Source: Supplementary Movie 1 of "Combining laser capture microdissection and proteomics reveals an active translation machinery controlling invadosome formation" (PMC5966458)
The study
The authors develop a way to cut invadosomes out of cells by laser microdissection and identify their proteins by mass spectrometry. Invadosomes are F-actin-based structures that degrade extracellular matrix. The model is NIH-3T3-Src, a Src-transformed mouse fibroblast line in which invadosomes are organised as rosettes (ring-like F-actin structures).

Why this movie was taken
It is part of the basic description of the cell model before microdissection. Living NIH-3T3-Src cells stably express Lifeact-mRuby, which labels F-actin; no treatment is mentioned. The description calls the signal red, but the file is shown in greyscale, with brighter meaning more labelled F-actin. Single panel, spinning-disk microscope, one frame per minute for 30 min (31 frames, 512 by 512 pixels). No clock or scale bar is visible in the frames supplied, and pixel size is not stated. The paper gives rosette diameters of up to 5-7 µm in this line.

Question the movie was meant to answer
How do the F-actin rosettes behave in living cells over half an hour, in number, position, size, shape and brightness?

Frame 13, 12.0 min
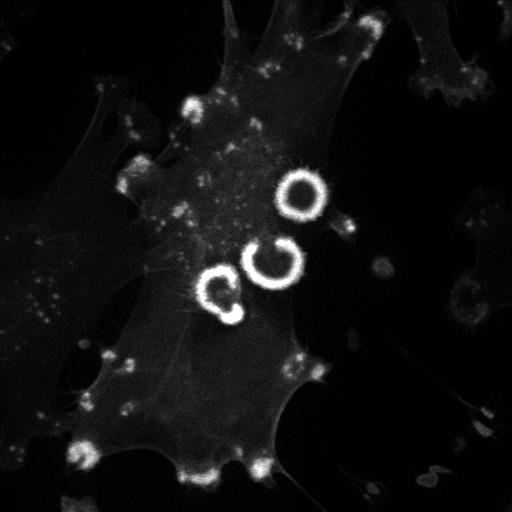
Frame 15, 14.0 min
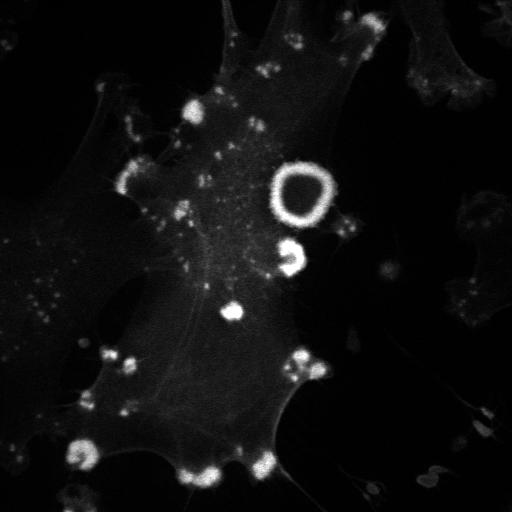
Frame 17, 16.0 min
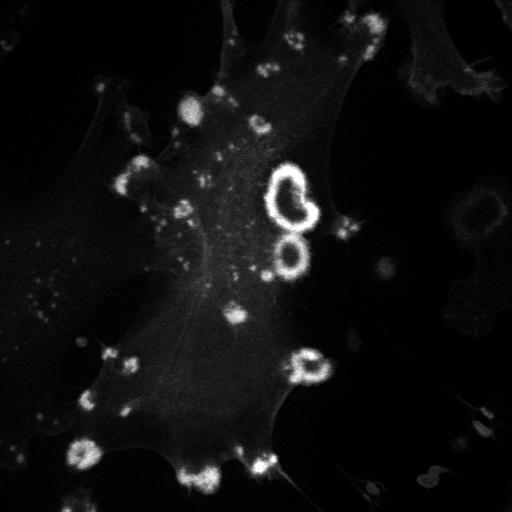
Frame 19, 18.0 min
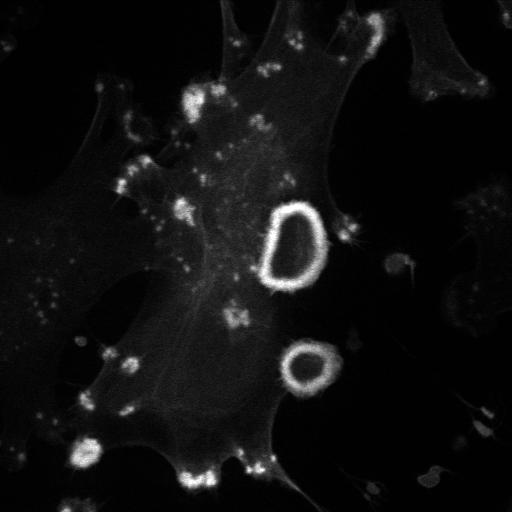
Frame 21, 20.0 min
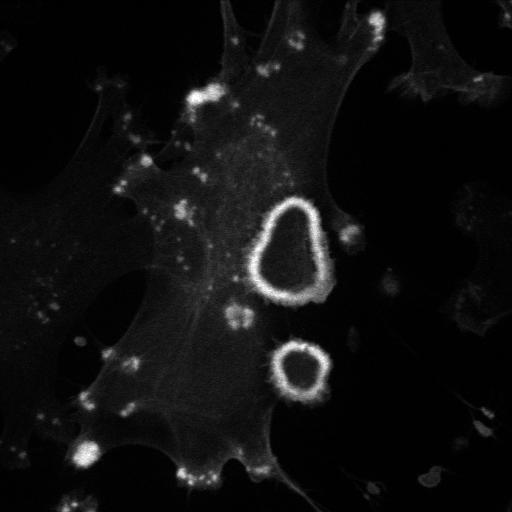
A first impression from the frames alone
Free ends of broken actin bands curl inward toward the former core, like broken wave ends. Seen: when a rim breaks, at least one free end usually turns into the core, giving hooks, a '2' shape at 13 min, a tight curl at 22 min and an inward-turned end at 24 min. Some curls end in closure into a smaller ring, others in collapse. Established: in excitable media, a broken outward-moving front curls toward its trailing side. Inference: a rosette band may be a short, outward-treadmilling wave whose tips curl this way. Contraction of a cut band could also bend the ends. No sustained spiral is seen, so annihilation or closure may come first. The notes describe single hooks but not this shared rule.

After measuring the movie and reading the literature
Some broken actin rings hook inward, not all
In one movie of Src-transformed cells, 4 of 14 loose ends of broken actin rings bent inward clearly more than an intact ring does, while most did not, so inward curling happens but is not a rule and its cause is untested.

The tests that would name a cause cannot be run here: frames are a minute apart, actin is unmarked, there is no inhibitor and no second movie. What can be tested is whether broken rosettes really curl inward, and what precedes it.

Rosettes in this movie grow, dent, break, reclose and collapse within minutes. Hooks are plain at frames 13, 14, 18 and 22-24. But any piece of a ring bends toward its centre, so I compared 14 loose ends with intact rings cut artificially everywhere. The intact-ring range is -4.2 to +5.0 px (5-95%). At first sight 3 of 14 ends exceed it inward (+7.2, +8.7, +9.4), 1 lies outside the other way (-4.8), 2 are borderline and 8 are ordinary. A fourth hook appears a minute later (+0.8 to +5.7). So 4 of 14 ends, in 4 of 5 events, hook inward; 10 do not. It is commoner than chance would suggest, but not a shared rule.

The wave reading is neither shown nor excluded. It needs a band advancing outward while its tip lags. Three of four hooked arcs were nearly still or mixed when the hook appeared (+0.6, -0.5, -1.4 px/min), and the freely advancing upper daughter (+3.8) has no inward curl. Yet the re-fused ring is hooked while advancing (+6.2, +6.8, partly because two rings had just fused), and the middle daughter had advanced +3.1 the minute before. Outward treadmilling of such rings is published.

Inward buckling before the break is a plainer source of direction. Three of five events show a clear inner dent in the last closed frame (8.7, 4.8, 5.7 px), one a weak dent (2.6) and one none (1.0). Overall 3 of 6 dented ring-frames broke next, against 2 of 29 undented ones, at a cut chosen afterwards. Against this, the big ring dented at frames 6-8 and healed, and the largest hook had no dent before it. Kuo and colleagues, the nearest paper, described concave rosettes that cleave in the same cell type and linked this to myosin II. I infer that buckling plus contraction is the main cause, at about 0.45, with wave tips and patchy rim loss at about 0.2 each.

The source paper cites the movie only to say that rosettes are dynamic. All main and supplementary figures were viewed; Fig. 4b holds an uncommented 9-shaped rosette, so the shape is not unique to this movie. What may be new is only the curl of free ends, in a handful of breaks in one movie.

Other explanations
(1) Broken-wave tip of an outward treadmilling band, about 0.2. FOR: outward treadmilling is reported in v-Src rosettes (PMC3857171); closed rings here grow about 3 px/min; the middle daughter had advanced +3.1 the minute before its tip curled; the re-fused ring is hooked while advancing (+6.2, +6.8, partly fusion); spirals exist in dorsal ruffles. AGAINST: 3 of 4 hooked arcs are nearly still or mixed when the hook appears (+0.6, -0.5, -1.4); the freely advancing upper daughter has no curl; no tip keeps rotating. A brief curl between frames is not excluded.
(2) Patchy rim loss and regrowth with no tip rule, about 0.2. FOR: frayed flank f23-24, reclosing f25-26, 10 of 14 tips unremarkable. AGAINST: 3 of 14 tips above a 5% null.
(3) Selection of striking shapes from ordinary ring geometry, about 0.13. FOR: most tips near zero, 11 of 14 positive but mostly small. AGAINST: 3 of 14 above the 95% line (binomial about 0.03, approximate, tips not independent).
(4) Focus or display artefact, under 0.02: hooks span frames while neighbours stay sharp.

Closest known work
Nearest: PMC5765046 (opened; its figures not viewed). Same: Src-transformed NIH3T3 rosettes become concave, then cleave; myosin II, MLCK and ROCK involved. Differs: passages read do not describe free ends or curling, and fission is far slower (median 78 min between events). Left as new: only the shape of free ends after a break, 4 of 14 tips.
PMC4289068 (opened): dorsal ruffles with spirals of 5-10 min rotation, division into arcs, fusion, annihilation; different structure, sustained spirals.
PMC5481797 (opened): bistable ruffle model in NIH 3T3, wave break-up and spirals.
PMC3857171 (opened): rosette growth by outer assembly and inner loss; no broken ends in passages read.
PMC4370635, PMC3206032, PMC5773524 (opened): expanding ventral rosettes, ventral waves, NIH-Src rosette motility; no matching description in passages read.
PMC10202956 (abstract only): podosome-cluster waves, chemo-mechanical model.

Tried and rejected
Circle-fit tip offset and raw turning: elongated rings are not circles, and a skeleton fork at f24-25 gave false outward turns (-64, -52 degrees). Outer-contour dent of the left ring: contaminated by the touching neighbour; replaced by the inner rim. An idea that breaks always follow dents: refuted by f6-8 (dent, no break) and f21 (break, no dent). An idea that only still arcs hook: refuted by the re-fused ring (f17-19). Integrated intensity cannot separate compaction from loss because of saturation. Left ring at f9 and f10 gave no hole in the null and was left out.

